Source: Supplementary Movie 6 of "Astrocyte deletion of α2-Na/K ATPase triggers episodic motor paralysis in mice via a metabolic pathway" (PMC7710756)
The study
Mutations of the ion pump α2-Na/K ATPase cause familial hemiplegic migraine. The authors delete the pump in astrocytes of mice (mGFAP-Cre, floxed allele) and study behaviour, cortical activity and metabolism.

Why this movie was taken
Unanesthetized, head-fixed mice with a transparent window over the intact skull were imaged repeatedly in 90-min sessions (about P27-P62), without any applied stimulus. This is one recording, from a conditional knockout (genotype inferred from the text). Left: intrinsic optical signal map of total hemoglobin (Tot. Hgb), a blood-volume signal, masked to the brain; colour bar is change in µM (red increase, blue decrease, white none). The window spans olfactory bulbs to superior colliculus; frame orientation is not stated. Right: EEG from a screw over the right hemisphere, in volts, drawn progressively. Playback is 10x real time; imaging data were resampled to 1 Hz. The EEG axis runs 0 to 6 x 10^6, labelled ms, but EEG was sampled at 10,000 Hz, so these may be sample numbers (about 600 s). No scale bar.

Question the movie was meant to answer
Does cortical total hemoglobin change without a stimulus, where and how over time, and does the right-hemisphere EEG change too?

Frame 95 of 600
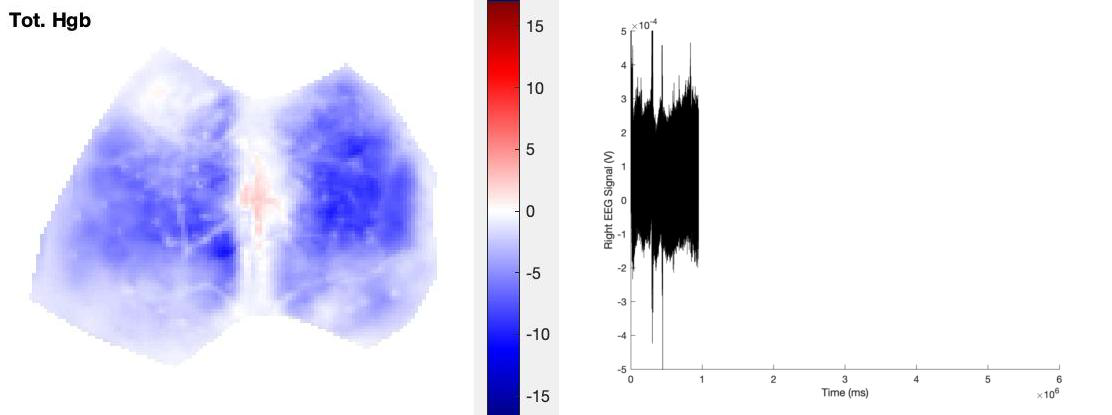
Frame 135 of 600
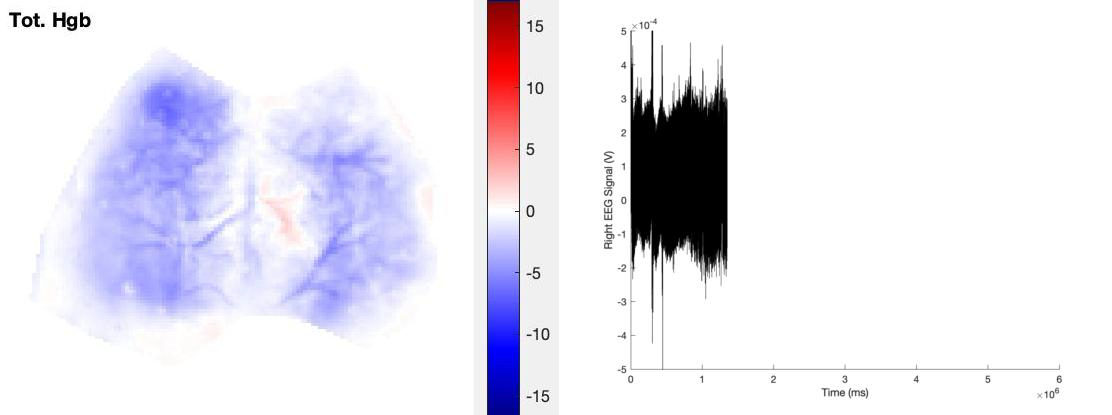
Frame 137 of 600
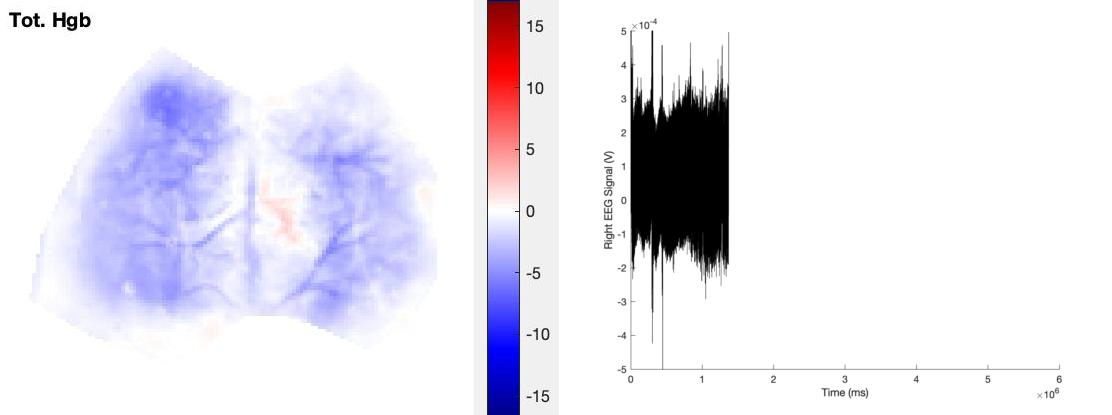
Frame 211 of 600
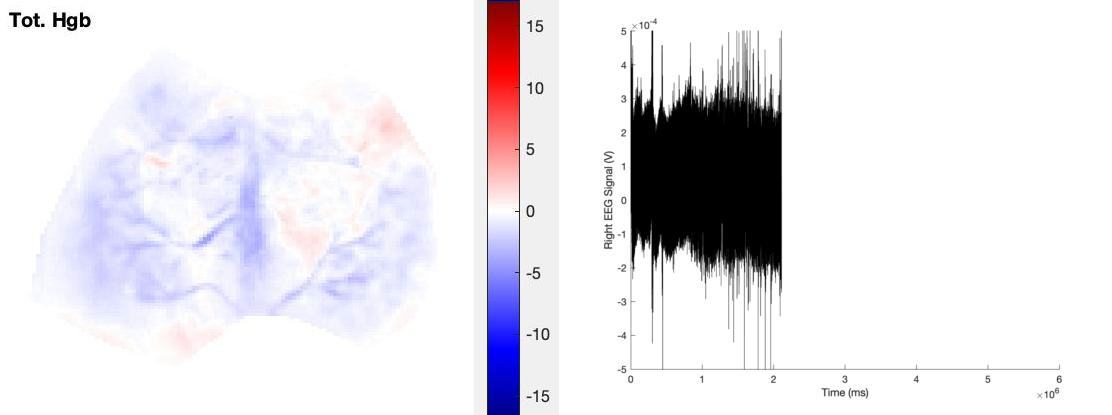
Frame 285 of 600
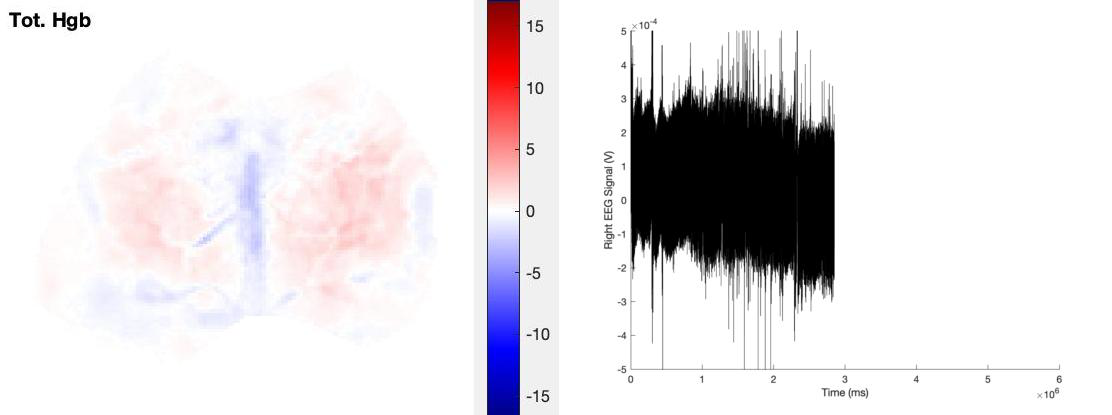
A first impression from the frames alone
Depletion after the wave is deep but recovers within minutes, then overshoots, which is short for classical post-depression oligemia. Seen: cortex falls about 6-8 µM below reference near 95-120 s, is near reference by about 211-223 s and 1-2 µM above it at 285-301 s. Known: oligemia after cortical spreading depression commonly lasts tens of minutes to an hour or more. The estimated 6 mm/min is also at or above the usual speed range, although it depends on an assumed window width. Inference: this may be an unusual form in awake or pump-deficient cortex, a shorter constriction phase, or a seizure-like spreading event. The unknown reference or temporal filtering could also hide a lasting deficit.

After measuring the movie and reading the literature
Detrending hides whether blood volume truly recovered
Cortical blood volume dips and comes back within minutes after this spontaneous wave, but each pixel's average and straight-line trend over these 10 minutes have been removed, so the clip cannot show whether it returned to, stayed below or rose above its level before the wave.

The tests that would settle this, a true pre-wave baseline over the 90-min session and awake evoked events in controls, could not be run. What follows concerns one event in one mouse.

After the wave the cortex turns deeply blue and pales within minutes, as the first reader said. In both lateral cores total hemoglobin falls to -7.3 and -7.6 µM at frames 108 and 99, recovers by half in 21-25 s, crosses zero at frames 237 and 221, and reads +0.9 and +1.5 µM at 285-301. Trough and fast return are too curved to come from a straight-line correction.

What cannot be read is the level returned to. Brain pixels have almost zero mean and slope over the 600 frames (0.03 µM; 0.05 µM per 600 s; SD 1.8), as in sCSD1, 3 and 4, and Methods describe mean subtraction and detrending. White means "on this pixel's fitted line", not "as before the wave", and the wave is under way when the clip opens.

The overshoot is weak. Against a line through frames 350-600 the cores exceed it by at most 0.14 µM, within noise. Evidence against me: left frontal cortex exceeds its line by 0.54 µM and the sCSD3 hemisphere by 0.35, so a small regional rebound may exist; sCSD1 and sCSD4 show none. Simulated constant deficits do not make the core overshoot either, so I do not claim that detrending alone created it.

Left frontal pixels offer a few pre-wave frames. They imply full recovery if no drift was removed, or a hidden deficit of 0.9-1.6 µM, against a trough of about 6.3, if the late level was flat. In sCSD3 the same assumption gives no deficit. A shallow lasting deficit is open, not shown.

The return repeats in 4 of 4 testable movies. The paper plots it for this event (Supp Fig 7b), and 14 of 14 anaesthetised P24 control maps of induced events show dip and return (Supp Fig 5, a check, by eye). Nothing ties it to pump loss. Knockout speeds near 6 mm/min are already reported.

Known oligemia lasts an hour or more in flow; in mouse total hemoglobin it had recovered in wild type by 35 min. A 10-min detrended volume clip cannot contradict that. Unusually short oligemia is not supported; cause and mechanism are untested.

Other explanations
1. Truly short oligemia from pump loss or waking, about 7%. For: left frontal pre-wave and late levels match if no real drift was removed; sCSD3 shows no deficit. Against: zero is built from the clip; anaesthetised controls also return on the display; the knockout mean trace looks no faster, if anything slower (by eye).
2. A lasting deficit of 1 µM or more hidden by detrending, about 30% (overlaps with the best explanation). For: any offset and line may be added back; 0.9-1.6 µM in left frontal if late-flat. Against: the same assumption gives the opposite sign, +0.7 to +0.8, in sCSD3, and the cores lack the rising tail a large constant deficit would leave.
3. True overshoot (rebound), about 15%. For: left frontal +0.54, sCSD3 hemisphere +0.35 above the late line. Against: cores at most 0.14, sCSD1 below its line throughout, sCSD4 at most 0.08.
4. Seizure-like event, about 3%. The paper lists it as bilateral sCSD with low-voltage EEG. No DC potential was available to test it.
5. Colour decoding or splice artefact, about 2%. Peak time moves smoothly from frame 8 to 33 across the left hemisphere.

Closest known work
Nearest outside paper: PMC8752088 (opened), total hemoglobin imaging after CSD in mice. A reduction below baseline persisted in all mice and had recovered in wild type by an experiment 35 min later. Same signal; differs in having a baseline, a longer record and needle-evoked CSD.
PMC7710756 (source, opened): same event and trace plotted, no claim on oligemia duration.
PMC12395755 (opened): review; oligemia for an hour or more, flow down about 60% in mice. Flow, not volume.
PMC9903222 (opened): spreading depolarization in hypertensive rats; says α2-pump-dysfunctional mice shift toward inverse responses. Not about short recovery.
PMC7416967 (abstract only): model of hour-long vasoconstriction.
Left as new: nothing biological; only the measurement that the clip's zero is a per-pixel detrended mean.

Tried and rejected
- Constant deficit as sole maker of the core overshoot: rejected; simulations of 3, 6, 10 µM and a slow 1800-s recovery stay negative at 285-301.
- "All overshoot is a straight line": rejected as a general statement. It holds in both cores, sCSD1 and sCSD4, but left frontal (+0.54) and sCSD3 hemisphere (+0.35) exceed their lines. The midline does not follow the core sequence at all (trough at 233).
- Pre-wave pixels as anchor: deficit of 0 to 1.6 µM depending on removed slope in this movie, none in sCSD3. Inconclusive.
- Global-signal regression as cause: not evident in the display.
- Speed in mm not re-measured; no calibrated scale.

